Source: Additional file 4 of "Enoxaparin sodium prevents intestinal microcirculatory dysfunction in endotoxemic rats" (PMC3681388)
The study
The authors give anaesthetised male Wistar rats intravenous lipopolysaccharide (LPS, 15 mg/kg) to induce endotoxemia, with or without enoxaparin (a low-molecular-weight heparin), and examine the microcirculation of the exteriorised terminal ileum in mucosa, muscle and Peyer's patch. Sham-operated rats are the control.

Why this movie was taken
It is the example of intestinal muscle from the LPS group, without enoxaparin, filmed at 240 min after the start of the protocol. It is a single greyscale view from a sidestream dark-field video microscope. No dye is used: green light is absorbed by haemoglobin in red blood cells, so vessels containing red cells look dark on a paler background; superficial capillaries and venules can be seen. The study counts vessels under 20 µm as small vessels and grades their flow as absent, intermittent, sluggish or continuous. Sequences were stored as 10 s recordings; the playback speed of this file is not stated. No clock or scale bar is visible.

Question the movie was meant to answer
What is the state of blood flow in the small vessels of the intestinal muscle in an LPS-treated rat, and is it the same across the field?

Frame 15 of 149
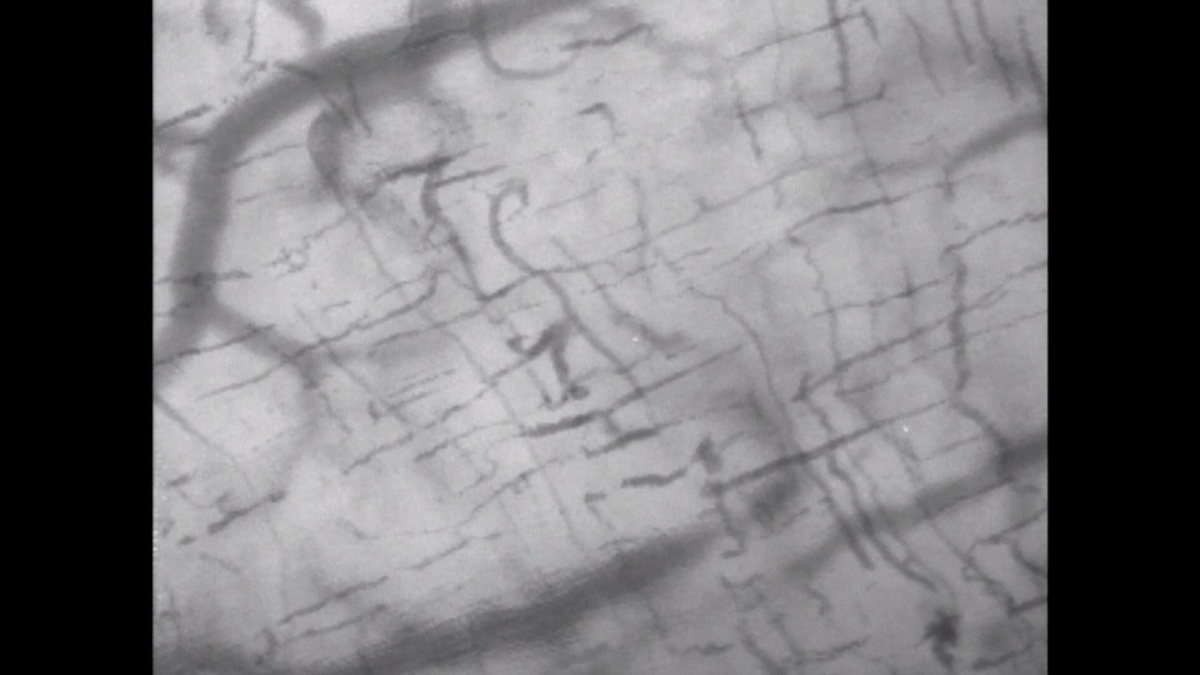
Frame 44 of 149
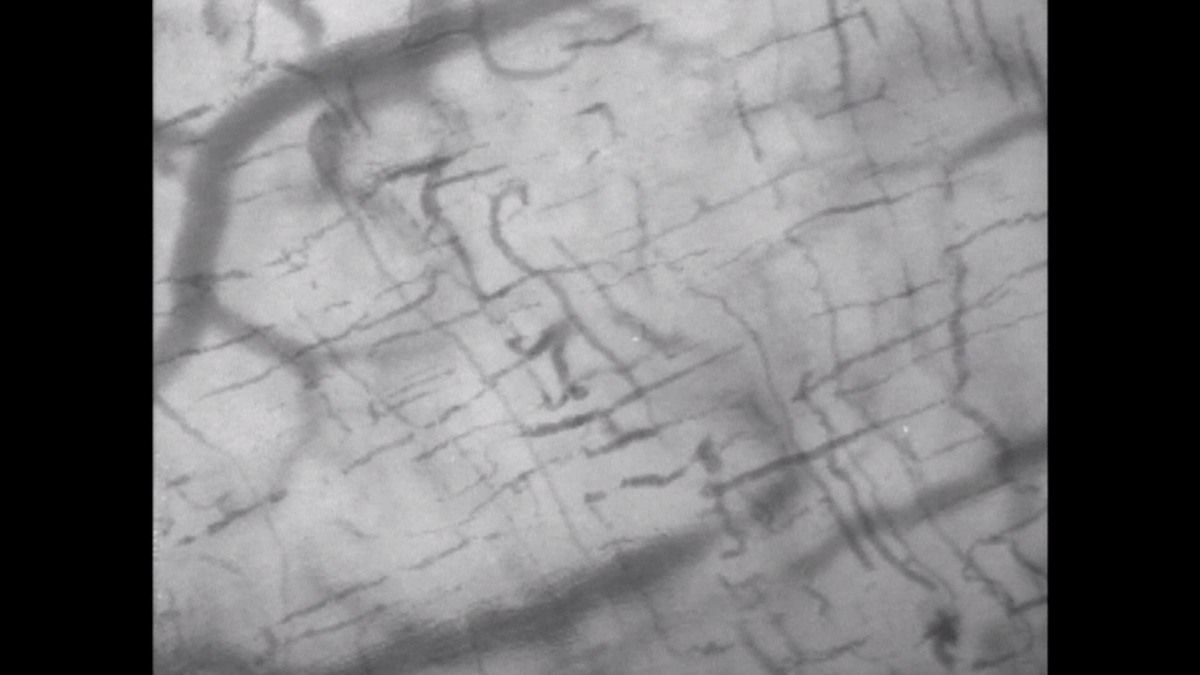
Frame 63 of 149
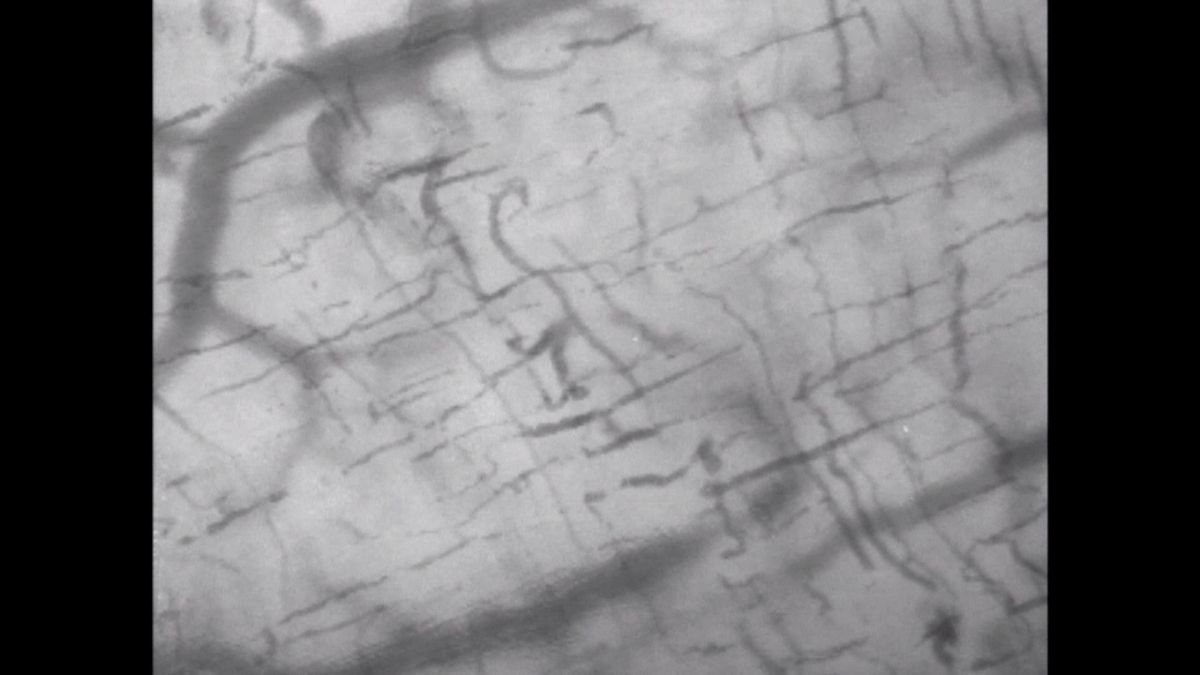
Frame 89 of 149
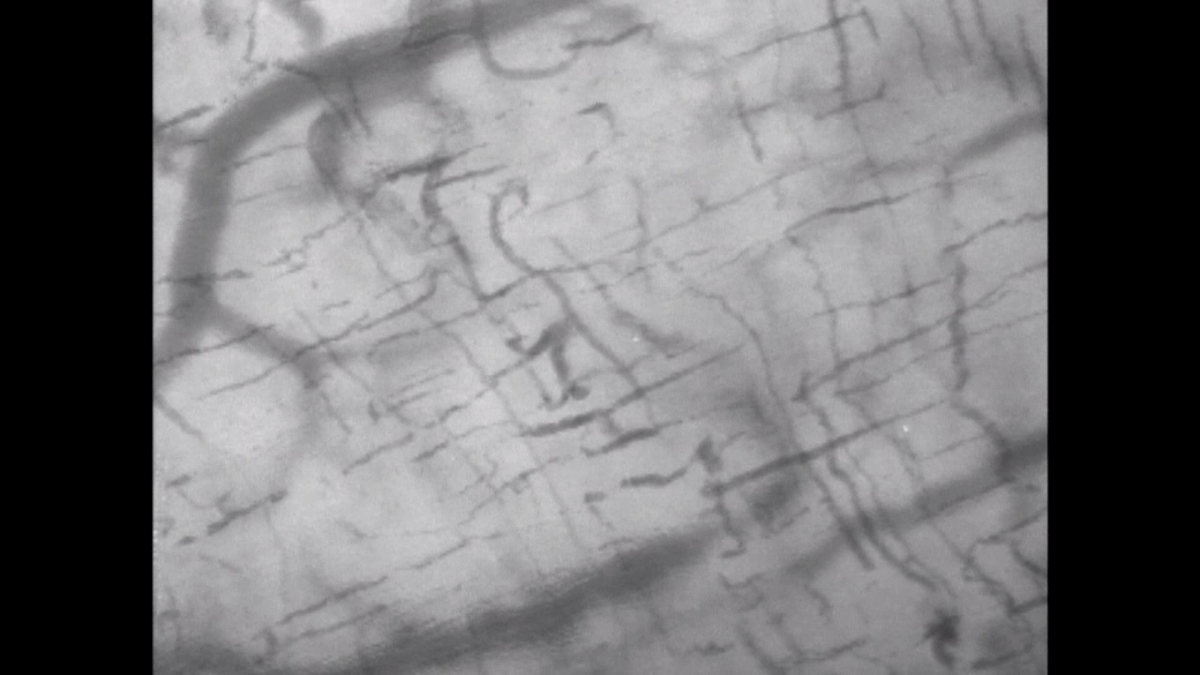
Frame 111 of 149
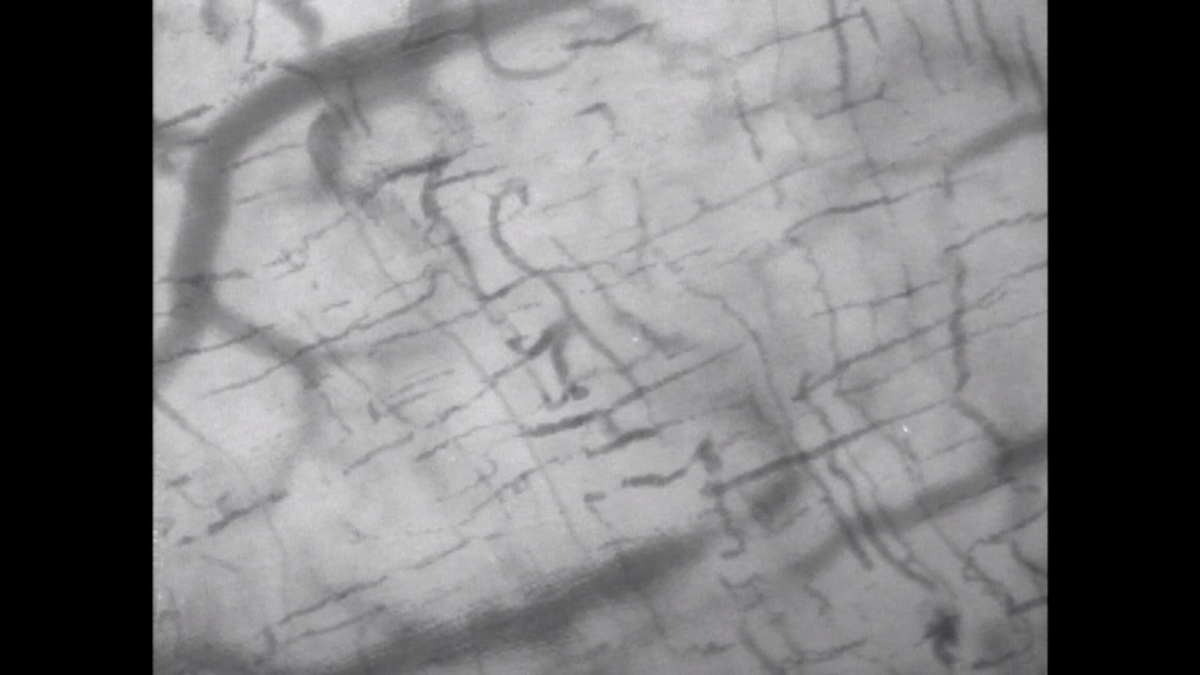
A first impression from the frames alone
One red-cell train advances in a ratchet-like way, with forward steps and partial slip-back. The train slips back around frames 18-23, 48-53, 65-70 and 138-143, with forward steps between, and gains about a third of its visible length overall. Reversal means the pressure difference along this capillary changes sign or a compliant segment recoils. Its mean driving pressure is probably close to zero. Such a vessel falls between the study's absent, intermittent and sluggish grades, and its grade would depend on when one looked.

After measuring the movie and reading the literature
Breath and probably pulse rock one creeping capillary
In one endotoxin-treated rat's gut muscle, the red cells in one capillary crept forward faster just before each of nine breath-like tissue twitches and fell back after eight of them, with a quicker, probably heartbeat, rocking on top, while a nearby capillary crept as slowly but hardly rocked.

What cannot be tested comes first: there is no airway, arterial or venous trace and no stated frame rate, so the cause is inferred. This is one capillary in one rat.

The stepwise advance is real. A broken column of red cells moves toward the lower trunk, 77 px net in 149 frames, 35% of its visible path. Tissue there moves less than 0.2 px and registration changes nothing.

The motion has two clocks. About every 15 frames the field twitches by a fraction of a pixel. The column moves faster than average before 9 of 9 twitches and backward after 8 of 9; the same count at other phases fails. Only four slip-backs reach 2.5 px after smoothing, the four the reader listed. The size of the forward runs is weak evidence alone, since ordinary frames give a median of 5.7 px. I infer that the twitch is breathing. A faster rocking, 3.34 frames and about 3.3 px peak to peak, was missed by the reader. It also appears in the vertical tissue shift and at a large-vessel edge, so heartbeat is likely. It is not proven: at 15 fps it would be 269 beats/min against a group mean near 500.

The best control is in the same field. A second capillary creeps at similar speed with slow and fast components 0.11 and 0.45, against 1.17 and 2.64 px/frame. It goes backward after 2 of 9 twitches. Synthetic steady creep gives almost no rocking.

The interpretation is partly supported. Reversal implies that the local gradient changes sign, and its mean is small beside its swings. Near-zero absolute pressure is not shown, because a high series resistance would look alike. Where the pulses enter is undecided: rocking grows toward the trunk over most of the path, but the last windows do not keep rising and a trunk patch that shares the slow rhythm lacks the fast one. Squeezing by tissue or probe remains a rival; the nearest opened paper warns of pressure-induced backflow in large venules.

The grading point is fair but modest: backward motion fills about 30% of smoothed time within a net advance, and the scale has no place for direction. All five figures were viewed; none plots this. It was not seen in S6 and could not be tested in drifting S2. Recorded pressures and a brief breath hold would decide.

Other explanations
1. Tissue or camera motion: rejected (95%+); tissue under 0.3 px, train several px, flanks and B do not follow. 
2. Tracker noise, compression, repeated frames: rejected; synthetic tests clean, frame differences never near zero. 
3. Squeezing of this capillary by moving tissue or probe, instead of pressure carried in the blood: open, about 25%. For: jerk timing, tissue carries both rhythms, and the consensus paper warns that probe pressure causes backflow, in large venules. Against: B lies in the same tissue and hardly rocks. 
4. Arterial-side pulses with a partly blocked outlet: open, about 30%. For: trunk patch lacks the fast rhythm. Against: rocking is larger nearer the trunk. 
5. Vasomotion or gut muscle contraction as source of the 15-frame rhythm: about 7%; intervals are a regular 14-16 frames; S6 and S3 show shifts near 17 and 14 frames. 
6. Recoil of a microthrombus: possible contributor, not testable.

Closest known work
Nearest: PMC2556744 (opened by passages), the consensus on grading, which says probe pressure can make large-venule flow sluggish, absent, alternating or backward. Same: alternating/backward flow in this kind of imaging. Left as new: a small capillary, reversal timed to a breath-like jerk and a faster field-wide rhythm, beside an equally slow capillary that barely rocks, in LPS gut muscle. PMC3750825 (opened by passages): driving pressure closer to venous; no reversal seen. PMC4898356 (opened by passages): raises reversal in CPR, could not measure direction. PMC1750974 (opened by passages): LPS lowers perfused capillary density in rat gut muscle. PMC13087001 (opened by passages): pig LPS gut; no relevant hit. PMC3347715 (abstract only): grading methods. Breath and pulse effects on microvascular flow are established knowledge; older print outside the open library was not searchable.

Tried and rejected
Registration artefact. Tracker bias. Forward-run size as evidence: dropped as a proof, since random frames give a median of 5.7 px. Trunk-side entry as the main reading: lowered, since the trunk patch has no fast rhythm. Vessels A, C, D and three static-looking capillaries: correlations 0.2-0.3, untrackable rather than negative. Trunk kymographs: one cycling patch, no general direction. A check failed and was rerun as a check. S2 traces: drift. S6 jitter peaks are near harmonics of a 17-frame event, so no heart rate cross-check. Scale: nominal field and Fig 4 arrow disagree by eye, so speed stays in px.

